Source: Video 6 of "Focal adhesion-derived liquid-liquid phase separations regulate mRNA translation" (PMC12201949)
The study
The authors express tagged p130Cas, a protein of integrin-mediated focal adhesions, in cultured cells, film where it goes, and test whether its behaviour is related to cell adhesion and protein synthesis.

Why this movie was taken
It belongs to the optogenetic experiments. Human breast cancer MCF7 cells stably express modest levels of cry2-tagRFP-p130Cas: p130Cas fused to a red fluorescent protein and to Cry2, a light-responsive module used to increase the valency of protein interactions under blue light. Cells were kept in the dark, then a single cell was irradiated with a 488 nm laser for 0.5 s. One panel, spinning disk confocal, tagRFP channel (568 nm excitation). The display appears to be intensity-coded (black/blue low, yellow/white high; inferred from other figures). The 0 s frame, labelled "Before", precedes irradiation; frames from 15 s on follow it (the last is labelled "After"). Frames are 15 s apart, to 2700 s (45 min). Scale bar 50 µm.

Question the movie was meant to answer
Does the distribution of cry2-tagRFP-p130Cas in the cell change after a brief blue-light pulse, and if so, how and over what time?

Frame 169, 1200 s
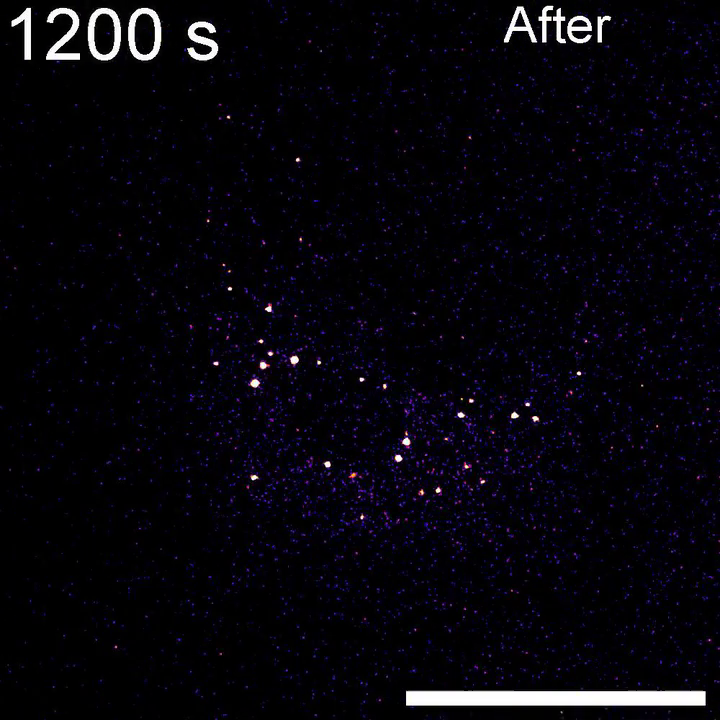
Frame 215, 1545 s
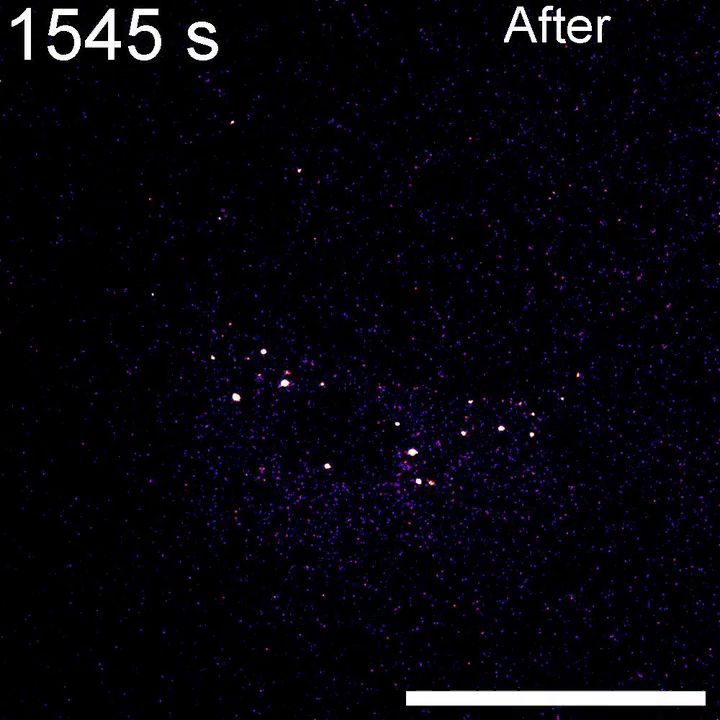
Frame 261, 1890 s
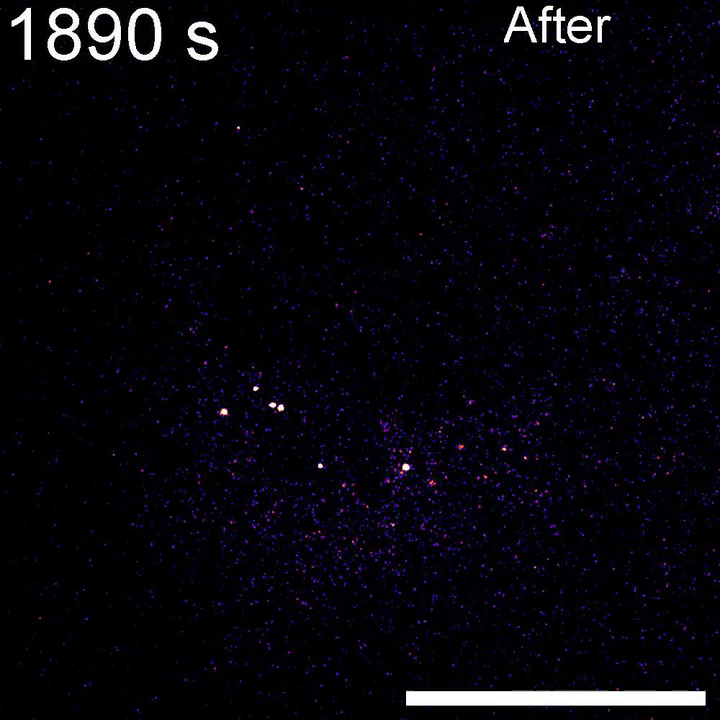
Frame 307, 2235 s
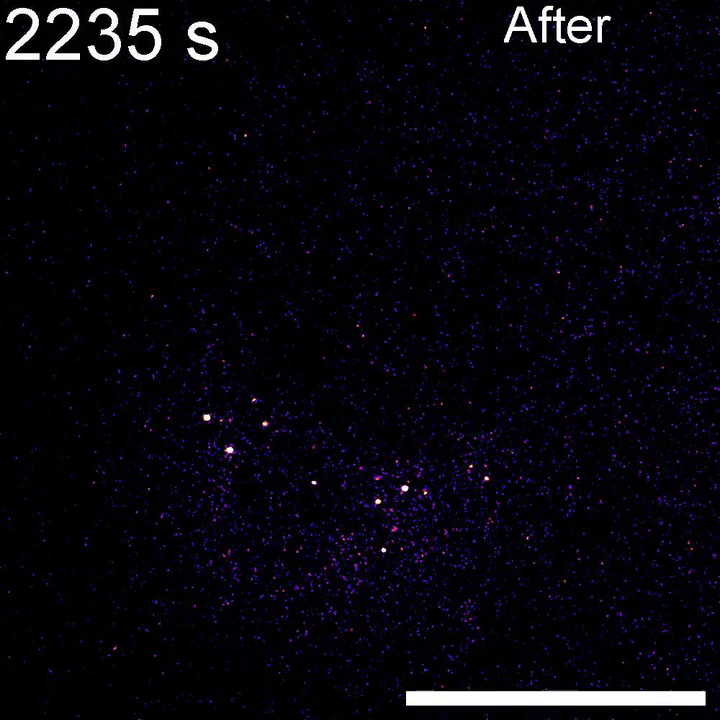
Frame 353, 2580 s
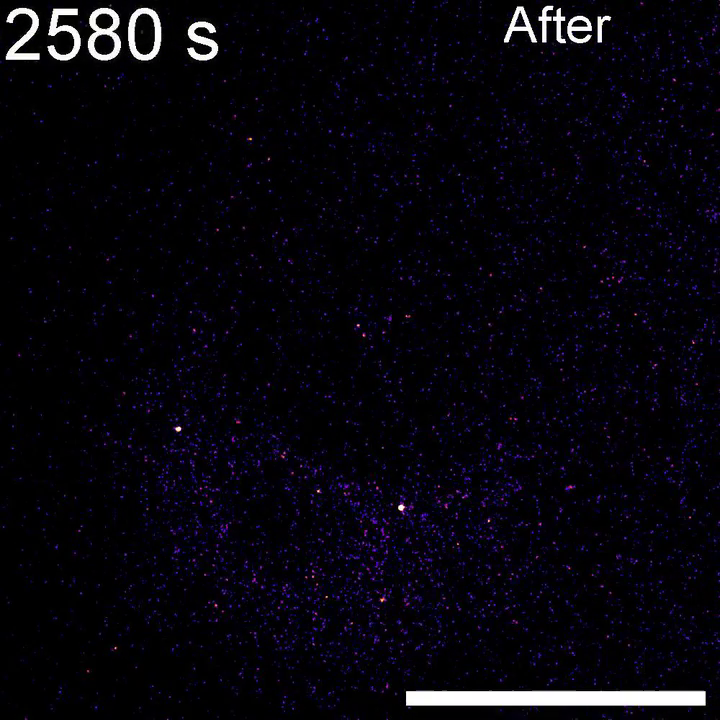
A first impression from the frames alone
One long-lived p130Cas cluster stays nearly fixed to the substrate while the nucleus and rear edge pass over it. Frames: a single compact punctum can be followed from about 1035 s. It keeps nearly the same position (within roughly 2-3 µm) to about 1905 s, then drifts only about 4-5 µm by 2610 s. Over the same period the nucleus shifts by well over 10 µm toward the convex side. The punctum begins at the leading side of the dark nuclear oval and ends near its trailing side and the concave edge. Its slow drift starts as the rear approaches. Clusters in the former upper arm are swept along instead. Inference: this survivor is probably attached to a ventral adhesion or another substrate-fixed structure under the nucleus, and is dragged once the rear reaches it. That would make it a different class from free cytoplasmic droplets, and its persistence long after expected Cry2 reversion could come from adhesion partners. The notes recorded its low mobility but not the passage of the nucleus across it.

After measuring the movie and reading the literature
A drifting droplet stalls, then nucleus crosses it
One light-induced p130Cas droplet in one cell moved about ahead of the nucleus, became nearly motionless as the nucleus's image reached it, and stayed nearly still, then was slowly dragged, while the nucleus crossed it; what stopped it is not known.

What could not be tested comes first. The movie has one plane and one colour, so whether this punctum lies beneath the nucleus, sits on an adhesion, or was stopped by the nucleus is unknown. There is one complete crossing, in one cell.

The observation holds. One punctum is linked from 435 to 2685 s, least surely at 720-840 s, against a fixed off-cell particle. From 1350 to 1905 s it shifts 1.3 µm, then 4.2 µm by 2610 s, while the nucleus moves about 19 µm from 1290 to 2610 s. The nuclear profile reaches it at about 1320-1350 s, is centred on it at 2010 s, and leaves it at the other border at 2610 s. The concave rear closes from 21 to 5.5 µm.

The first reader's explanation needs changing, because the punctum was not fixed throughout. At 720-1050 s it moved as its neighbours did (1.0 µm² in 60 s); at 1290-1560 s this was 0.054 µm². Neighbours kept a median step of 0.54 µm while this one fell from 0.32 to 0.11 µm. Dragging began near 1900 s, with the rear still 14.5 µm away at 1950 s, at about 0.4 of nuclear displacement.

My first thought was that the nucleus caught it. The timing fits, and of 45 long tracks it is the only one going from mobile to lastingly fixed. But the counts weaken this. Two other droplets over the nucleus stayed mobile and one short one was slow, so two of four under-nucleus episodes were slow. Slowing started minutes before contact, and the change-point (1230 s) falls just outside the border. The droplet was mobile when close to the border at 750-870 s. No other front-side droplet was seen to be arrested. I therefore put docking on a cortical or adhesion structure at 0.4 and capture by the nucleus at 0.35. Against docking, the other lasting switches run from fixed to mobile (six tracks), and Methods place droplet focus 2-3 µm above adhesions, with planes combined.

Figure 8E shows this cell and 8F counts droplets; Figure 8-figure supplement 1 and the checklist add nothing on motion. Three other movies, sampled at 12 frames each, show no such crossing. Low mobility near adhesions is known for TNS1 condensates. What remains new is one droplet's switch and its crossing by the nucleus. Z-stacks with nuclear and paxillin markers over many crossings would decide.

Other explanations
(1) Docking, nucleus incidental: 0.4. For: a fixed class exists (5 long tracks never mobile, step down to 0.05 µm); slowing precedes contact; p130Cas is an adhesion protein. Against: the other lasting transitions run fixed-to-mobile (6 tracks); Methods put droplet focus at mid-nucleus, 2-3 µm above adhesions, though planes were combined and Video 6's plane is not stated; no marker. (2) Capture by the nucleus: 0.35, evidence as above. (3) Dorsal tether, above the nucleus: 0.12; no depth data. (4) First reader's version, fixed from the outset and dragged on arrival of the rear: 0.05; against: earlier mobility, and drag starting 14.5 µm from the rear. For: its step in 1560-1900 s equals that of the fixed puncta. (5) In a nuclear fold or inside the nucleus: 0.03; it crosses the whole profile. (6) Tracking switch at 720-840 s, so that the mobile and fixed phases are different objects: 0.05; against: the step was still 0.31-0.38 µm at 930-1170 s, after the uncertain interval.

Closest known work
Nearest opened: PMC13396368 (passages). TNS1 condensates near focal adhesions have very limited mobility and distal ones move in the cytosol. Same: two mobility classes of adhesion-protein condensate, as docking would predict. Left as new: one p130Cas droplet switching from mobile to fixed, and a nucleus crossing it. PMC4792134 (passages opened): beads within one nuclear radius show subdiffusive features; beads, not condensates, no passing nucleus. PMC12637021 (passages opened): talin retains tensin3 in adhesions; molecular turnover, not droplet motion. Not opened, abstracts only: PMC10120019 (lipid droplets deform nuclei), PMC10088059 (ER contacts and membraneless organelles), PMC8791637 (p130Cas and FAK phase separation). Searches for granules caught under a moving nucleus found no match.

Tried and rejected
Results against my reading: two under-nucleus droplets mobile; mobility declining before contact; near-border contact at 750-870 s without arrest; no second front-side droplet arrested. One other droplet (352,306) had a temporary fixed spell after moving (600-945 s), so the switch is not unique if temporary spells count. First threshold segmentation of the nucleus failed after about 1830 s; replaced by ellipse fit checked by eye. First rear-edge measure locked onto the punctum; replaced. General slowing rejected: neighbours' median step unchanged at 0.54 µm to 1900 s. Focus jump: intensity 617, 640, 607 at 1245, 1335, 1425 s, no sharp change, but near saturation, so a weak test. Not run: z position, adhesion colocalisation, FRAP on fixed against moving droplets (need new data).

